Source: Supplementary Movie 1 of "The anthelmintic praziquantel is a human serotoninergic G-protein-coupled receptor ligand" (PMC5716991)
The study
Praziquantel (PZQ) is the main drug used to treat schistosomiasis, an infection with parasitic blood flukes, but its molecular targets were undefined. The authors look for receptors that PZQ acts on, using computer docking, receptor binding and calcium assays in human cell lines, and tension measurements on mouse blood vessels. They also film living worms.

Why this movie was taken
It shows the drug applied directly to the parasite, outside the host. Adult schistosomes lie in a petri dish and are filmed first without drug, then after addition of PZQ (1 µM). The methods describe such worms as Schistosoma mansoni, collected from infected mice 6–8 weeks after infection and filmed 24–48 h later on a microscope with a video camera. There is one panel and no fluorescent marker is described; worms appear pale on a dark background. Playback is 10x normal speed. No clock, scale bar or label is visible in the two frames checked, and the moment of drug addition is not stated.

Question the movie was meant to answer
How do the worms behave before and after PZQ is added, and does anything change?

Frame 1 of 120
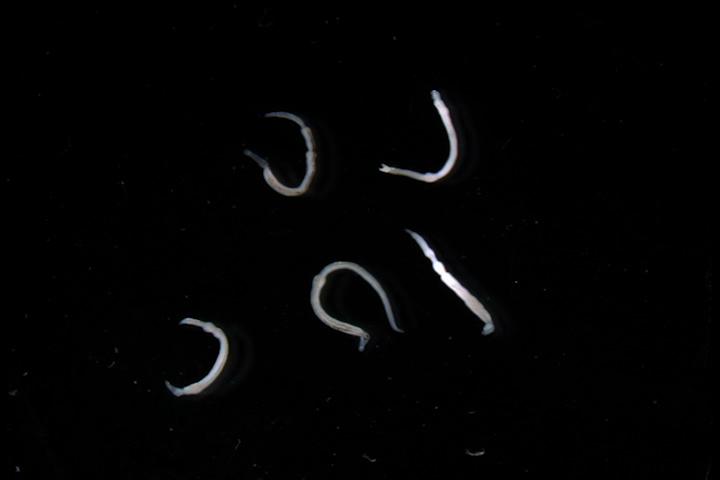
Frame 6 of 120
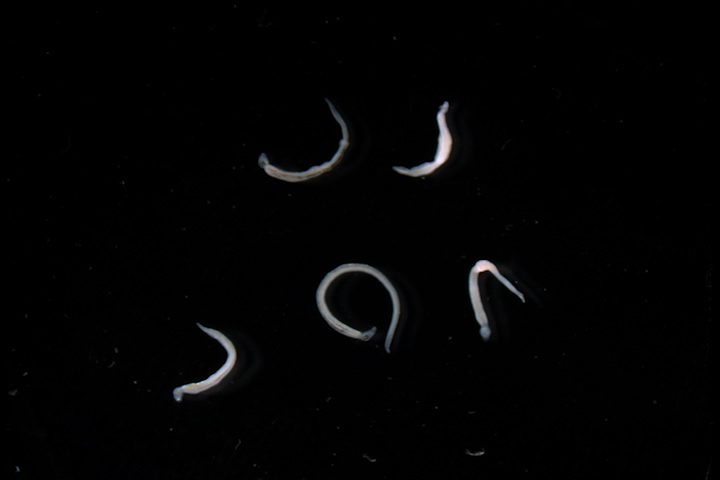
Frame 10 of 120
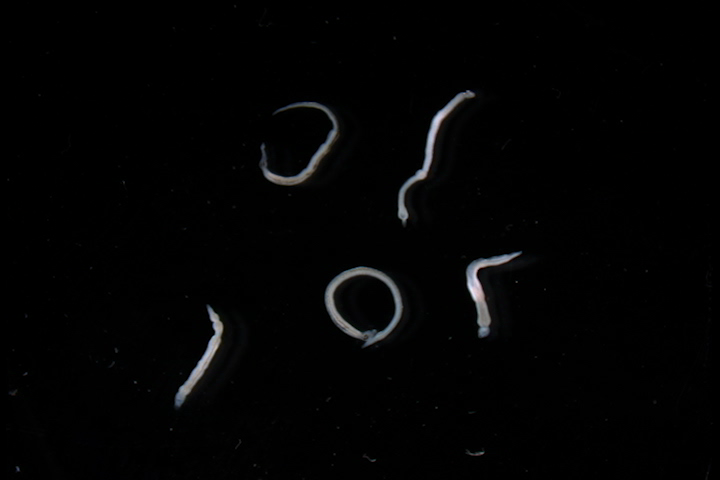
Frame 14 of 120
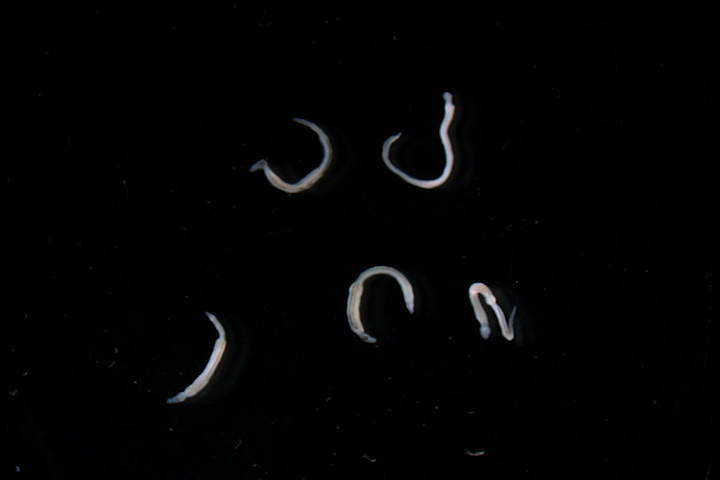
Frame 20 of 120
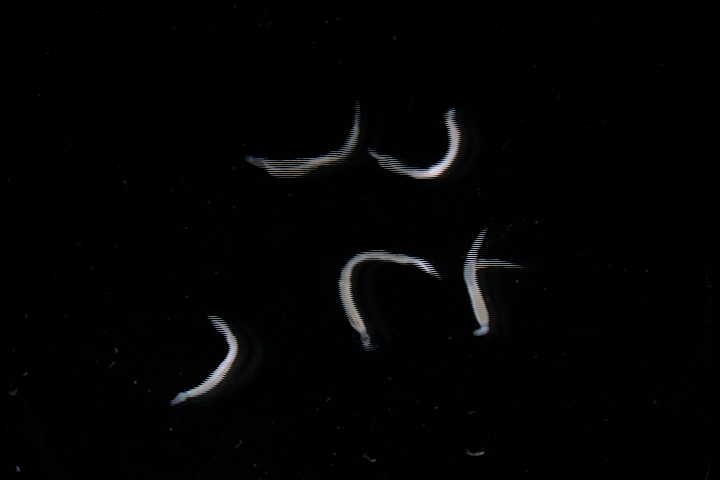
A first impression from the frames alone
Three worms bend almost only toward one side before drug, so the later coiling may exaggerate a normal bias. Seen: relative to its head, the lower-left worm goes from nearly straight (10) to a ring (48), but its main curve stays on one side. The middle worm's front arch keeps one handedness throughout (1, 10, 20, 31, 44), and the upper-left worm also stays hooked one way (6, 25, 28, 44). The upper-right and far-right worms bend both ways. Inference: a worm lying on its side may have stronger dorsal or ventral longitudinal muscle, or resting tone. Raising tone everywhere with PZQ would then coil it without the drug acting on one side only. The notes treated the curl side mainly as a post-drug puzzle.

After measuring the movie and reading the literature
Drug-curled flukes may close on their usual side
Before the drug, three of five blood flukes bent the body to one side in every usable view, and in those three the drug curl closed with the same dark-striped flank outward, but one other worm gave the opposite answer and one gave none.

Two tests limit this report. Worm identity cannot be carried through the cuts and handling in frames 52-56. And a body marker that could replace it agrees in three of five worms, disagrees in one and is undecided in one.

The observation itself holds. I separated the interlaced fields, traced midlines from head to tail and summed turning. Before drug the lower-left worm bent left in 102/102 fields, the upper-left in 97/97 and the middle worm right in 65/65 usable fields. The upper-right and far-right worms bend both ways, as the first reader said, yet favour one side in 83% and 85% of usable fields. These fields are not independent; the sample is five worms in one dish. In a single disturbed field at frame 52, the upper-left worm is balanced and the middle worm bends partly the other way, so the habit is a preference and may be sharpened by the anchored head.

Does the drug coil follow the habit? By position, coil handedness matches in five of five at frame 57, which is only suggestive without identity. Three worms carry a dark lengthwise stripe. It is fixed to the body, staying on its side when the front body is straight (27/27 fields) and, in the upper-left worm, when briefly reversed (2/2). In the lower-left, upper-left and middle worms it lies on the outer flank before drug and again on the outside of the coil. Lighting cannot explain this for the upper-left and middle worms, but could for the lower-left. The far-right worm's weak asymmetry has opposite signs before and after: a counterexample, a roll or a swapped worm. The upper-right worm has almost no asymmetry after drug.

So the reader's prediction that the habitual side becomes the inner side is supported in 3/5 worms. The inner side is probably ventral, since a projection read as the ventral sucker sits there in five treated worms, judged by eye. The proposed cause, an even rise in tone acting on uneven muscle, is untested. Worms are also tightly curled in frame 53 while the pipette is visible and then open, so the first curl may reflect handling.

The paper uses the movie to show paralysis. Fig. 3e draws a coiled worm and Supplementary Fig. 1d shows curled worms under PZQ, without bending side. The nearest paper opened describes PZQ-treated males as half-moons; what remains new is the before/after side comparison. Side-marked, unanchored worms with a vehicle control would decide it.

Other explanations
1. Anchoring and lying side set the one-sided bending. For: heads barely move; UL and Mid are less one-sided in the disturbed frame 52. Against: after being moved, 3/5 still curl with the same flank outward. As a contributor 0.5; as the whole explanation 0.2.
2. The drug acts on one side and the match with habit is coincidence. For: every coil is one-sided; FR's marker disagrees with its habit. Against: 3/5 already favoured that side. Not excluded. 0.3.
3. The first curl is a response to flow or touch. For: worms are tightly curled in frame 53 with the pipette visible, then open to C shapes by 57. Against as a full account: progressive, lasting coiling from 57 to 120. For the first curl only 0.4.
4. Wrong identity or a body roll. For: UR does not fit the tracking and Mid/FR are ambiguous; a swap or roll would also explain FR. Against: handedness matches 5/5 by position (chance 1/32 if identity holds) and the strong stripes occur at LL, UL and Mid both times. 0.3.
5. Stripe made by bending or lighting. Bending rejected (stripe unchanged when straight or reversed); lighting rejected for UL and Mid only. 0.1.
6. Segmentation or interlacing artefact in the bending traces: fields were separated and bends are visible by eye. 0.02.

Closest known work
Nearest: PMC7846515 (opened, passages): PZQ-treated male S. mansoni 'heavily contracted shaped as half-moons', females 'contracted and curled'. Same: curved contracture under PZQ. Left as new: the comparison of pre-drug bending side with coil side, 3/5 worms.
PMC4571110 (opened): other trematodes; suggests muscles holding tension 'when the trunk is ventrally curved'. Same: ventral curving as a normal posture. Differs: no drug, no schistosome bending measured.
PMC3542114 (opened): forskolin, and as cited there kainic acid, cause coiling in adult S. mansoni. Same: coiling without PZQ. Differs: no side.
PMC6901322 (opened): (R)-PZQ spastic paralysis and TRPM channel; no coil side found.
PMC11732042 (opened): PZQ currents in muscle and neurons; no side comparison found.
PMC7366562 (opened): no match for curl, coil or dorsal.
Searches cover open-access titles and abstracts only; older physiology papers could contain this.

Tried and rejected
- Identity across frames 52-56 by colour, area or position: inconclusive.
- Automatic dark-dip position: mostly hit the profile edge; brightness asymmetry used instead.
- Stripe test in FR: opposite sign before and after, so against. In UR: undecided.
- Claim that lighting is excluded for all three striped worms: withdrawn for LL.
- LL reversal in frame 52: head/tail error. Mid reversal at frame 12: head/tail swap in a ring.
- Dorsal/ventral from the stripe: ambiguous. Sucker side: by eye only, unblinded.

